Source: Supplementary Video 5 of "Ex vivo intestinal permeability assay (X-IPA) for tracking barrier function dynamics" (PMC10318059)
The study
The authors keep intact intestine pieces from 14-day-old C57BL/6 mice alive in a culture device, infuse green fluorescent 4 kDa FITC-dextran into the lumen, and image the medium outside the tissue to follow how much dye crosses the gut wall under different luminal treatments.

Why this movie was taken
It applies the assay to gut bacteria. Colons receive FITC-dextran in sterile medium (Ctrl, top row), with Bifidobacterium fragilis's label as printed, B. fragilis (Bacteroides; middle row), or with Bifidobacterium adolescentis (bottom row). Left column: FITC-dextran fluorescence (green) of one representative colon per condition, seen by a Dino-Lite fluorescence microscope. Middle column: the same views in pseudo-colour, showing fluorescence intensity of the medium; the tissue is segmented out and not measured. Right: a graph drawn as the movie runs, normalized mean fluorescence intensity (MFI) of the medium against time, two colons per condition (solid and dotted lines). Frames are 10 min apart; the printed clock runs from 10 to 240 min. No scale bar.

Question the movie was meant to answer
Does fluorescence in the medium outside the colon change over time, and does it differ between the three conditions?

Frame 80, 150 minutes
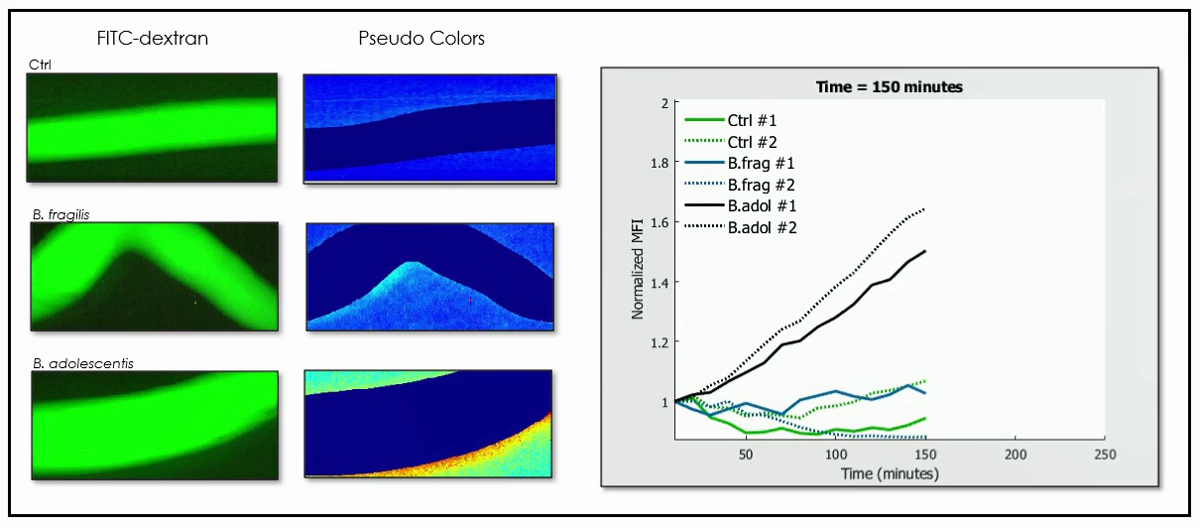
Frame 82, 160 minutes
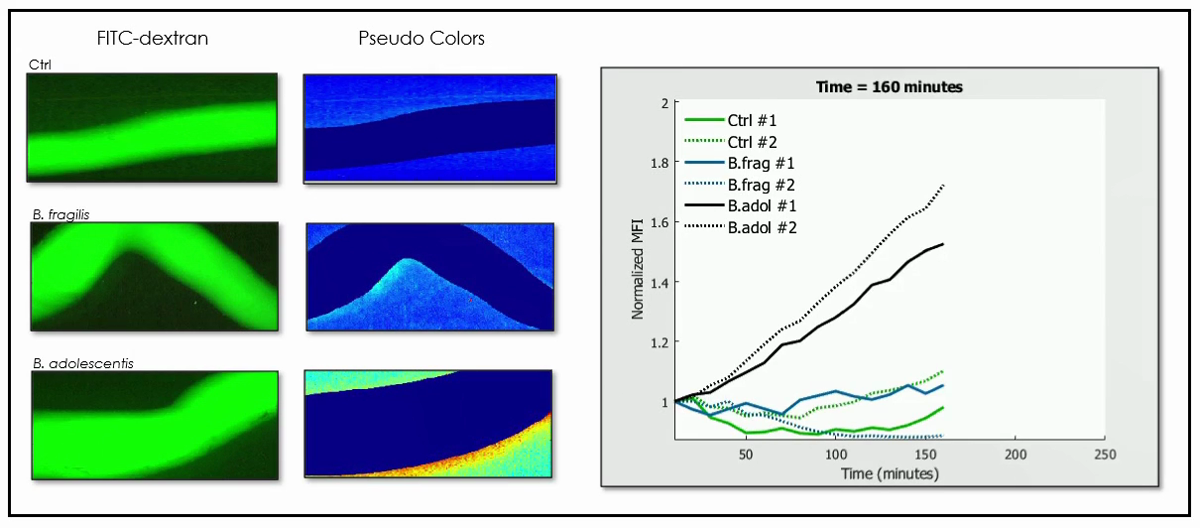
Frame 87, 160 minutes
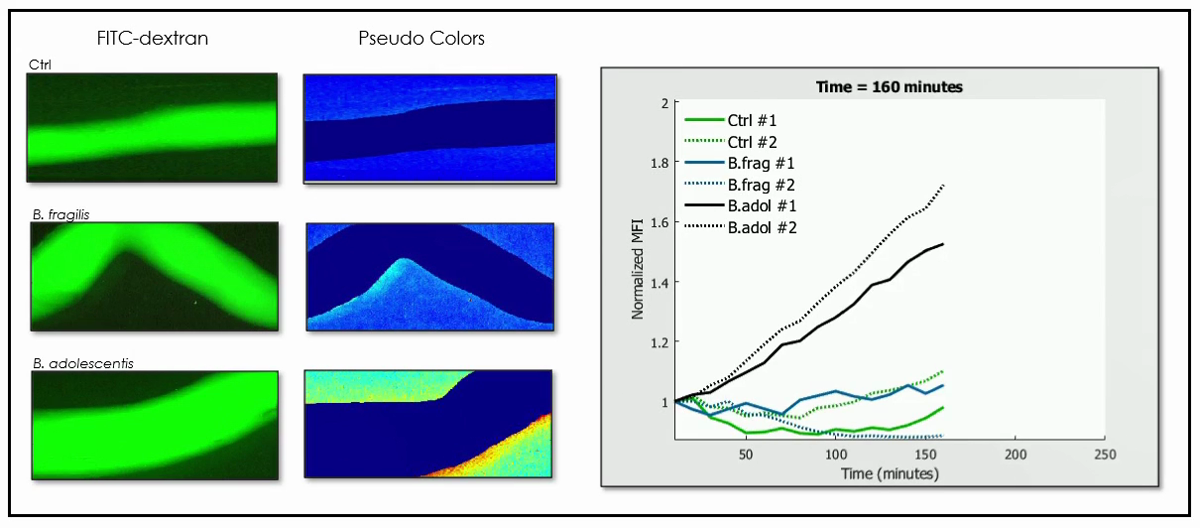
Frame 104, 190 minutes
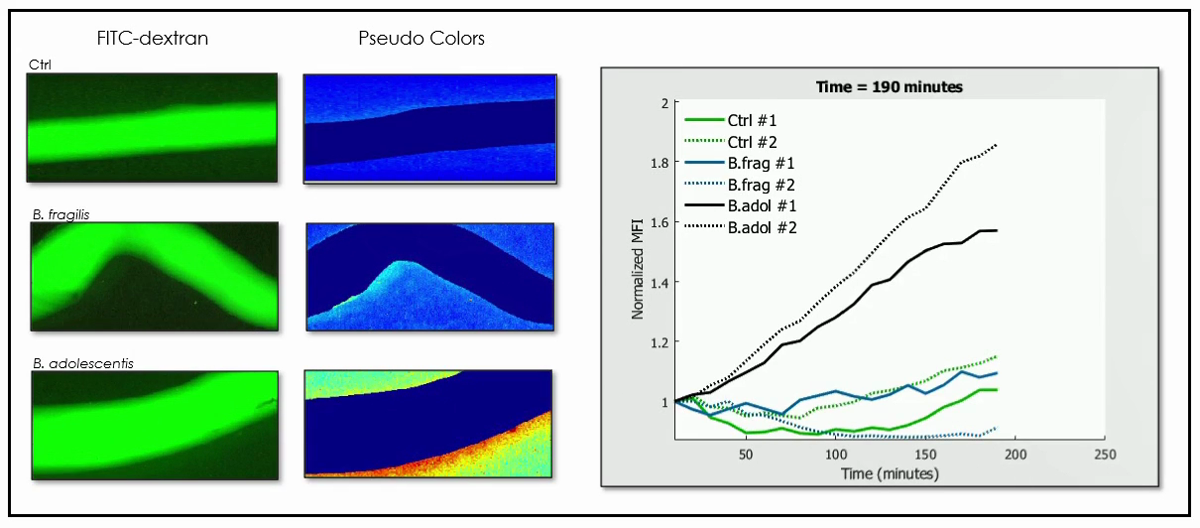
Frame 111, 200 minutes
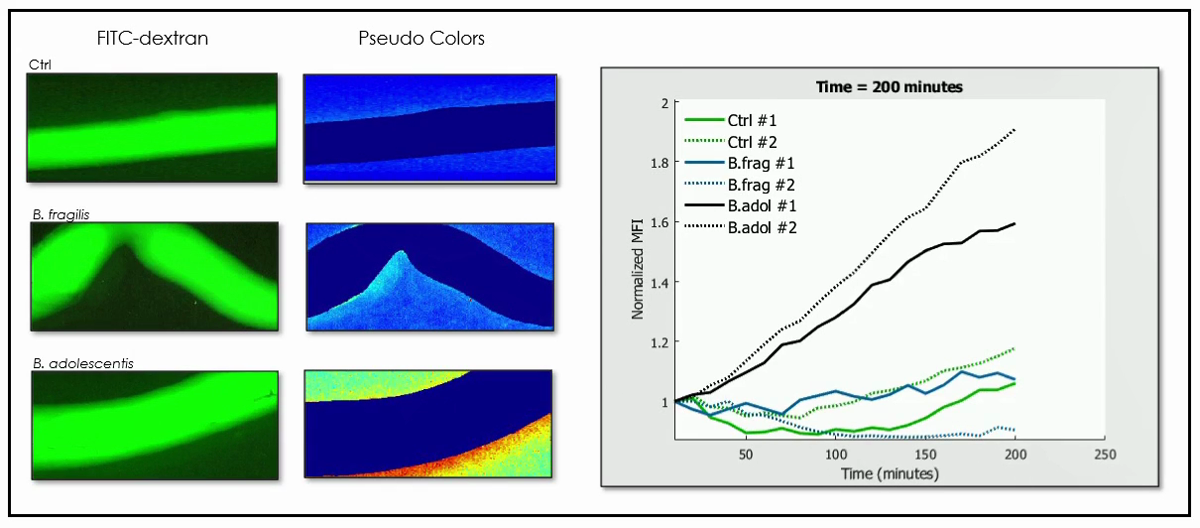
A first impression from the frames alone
B. adolescentis leak slows late and unequally while sterile controls are still rising. Seen: both B. adolescentis traces climb from about 30 min. #1 flattens after about 150-170 min and dips near 220, ending about 1.60. #2 continues to about 2.0 and slows only at 230-240. Both controls keep gaining, by about 0.06-0.07 over the last 30 min. Inference: the excess passage may be a temporary phase rather than a permanently open wall. Candidates are a falling dextran gradient, partial barrier recovery, exhaustion or death of the bacteria, washout balancing leakage, or changed sampling. Normalization to different starting values also prevents treating equal relative slopes as equal fluxes. The unequal timing argues against one fixed experimental time causing both slowdowns.

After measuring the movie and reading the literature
Bacteria-induced gut leak signal flattens late, unevenly
In both mouse colons given B. adolescentis, the dye signal outside the gut rose more slowly late in a four-hour run while both sterile controls still rose, but nothing in the data shows whether the gut wall resealed.

The tests that would decide the cause (dextran in lumen and bath over time, a late second tracer, pictures of colon #1) are absent, so only the slowing itself is established.

Dye is pumped through a living mouse colon, and brightness of the bath stands for leak. In 2 of 2 colons given B. adolescentis the plotted rise slows late: #1 from 0.257 to 0.017 units per hour, breaking near 160 min; #2 from 0.327 to 0.167, breaking near 195 min. Both sterile controls keep gaining, 0.056 and 0.066 in the last half hour.

The slowing is not unique to bacteria. In the putrescine movie 3 of 4 colons at 66-100 mM also slow. But 0 of 5 EGTA or ethanol traces plateau late, so the assay does not force it. Putrescine cannot tell recovery from artefact, since both could happen there too.

I asked whether the way the bath is sampled creates the effect. The displayed colon is #2, judged from step changes (r 0.75 versus 0.16 for #1), so the colon that really flattens is not seen. As the displayed gut narrows, the measured bath doubles in area. Holding distance and side fixed, the slope still drops from 25.8 to 17.0 per hour, a difference of about two standard errors, and this corrected signal follows the plotted trace at r 0.999, better than the raw mean. The displayed 100 mM putrescine colon slows at fixed distance without narrowing. Sampling is thus at most a minor cause. Slowing looks one-sided in the last 50 min, but over 150-240 both sides share a slope near 21, down from 29.

Bacterial death is opposed by higher counts at four hours, though from single bars. Exhaustion of dye is unlikely with 500 ug/ml pumped in. Camera response is nonlinear, yet the brighter-rising colon bends less. What remains is transport and filling of the gut and bath (about 45%) against partial resealing (about 30%); this split is judgement.

The paper plots these curves in Fig. 2F and the putrescine ones in 2C, but sums each up as one linear slope and does not discuss the slowing. No other paper was opened; six searches showed no report of a transient B. adolescentis leak. The useful lesson is modest: with two colons, one average slope hides a change in rate, whose cause is open.

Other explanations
1. Partial resealing / temporary opening: about 30%. For: #1 ends with a slope below both controls; correction for geometry leaves about a one-third slowdown in #2 on both sides over 150-240; ethanol-treated Caco-2 TEER dips and recovers in Fig. S1E, a different system. Against: no independent permeability measure; upper side of #2 does not slow in the last 50 min; n = 2.
2. Changed sampling as the main cause: about 10%. It exaggerates the stop in the panel mean, but see the contrary results above.
3. Falling dextran gradient: about 5%. 500 ug/ml is pumped in. A blocked or less filled lumen stays possible: saturated area falls from about 0.55-0.60 to 0.34.
4. Bacterial death: under 5%. CFU/ml is higher at 4 h (Fig. S2B; single bars, no error). Lost activity is untested.
5. Washout balancing leak: flow rate not stated in the text; rising controls and EGTA argue against a shared strong washout, not a chamber-specific one.
6. Camera ceiling: under 5% alone; at most 3.2% of medium pixels reach the scale top and brighter-rising #2 bends less. Raw starting brightness of #1 is unknown.

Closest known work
PMC10318059 (opened, the source; the only paper I opened): plots the same slowing in Fig. 2F and the like in 2C. Left as new: only the measured breaks and slopes, the match of the displayed colon to #2, and the geometry test. Not opened, seen as abstract openings only: PMC6024777 (4 kDa FITC-dextran in mouse plasma peaks 45 min after dosing; in vivo transit, different process); PMC11794259 and PMC12734236 (B. adolescentis presented as barrier-supporting; opposite direction, no leak time course). Six searches gave no paper on a transient B. adolescentis leak; this is a limited search.

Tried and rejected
Sampling artefact as full cause: not supported. A strictly one-sided slowdown: holds for the last 50 min, vanishes over 150-240. The displayed 66 mM putrescine colon keeps rising overall but its upper side pauses, 155 at steps 13-14 to 152 at step 18, while the lower side rises, so side differences are common. Bacterial death, colour saturation, repeated frames. Fixed pixel regions disagree: top-left green 8.0 then 2.6/h, bottom-right 5.1 then 4.6/h; the tissue moves relative to them. Early automatic dotted traces discarded.

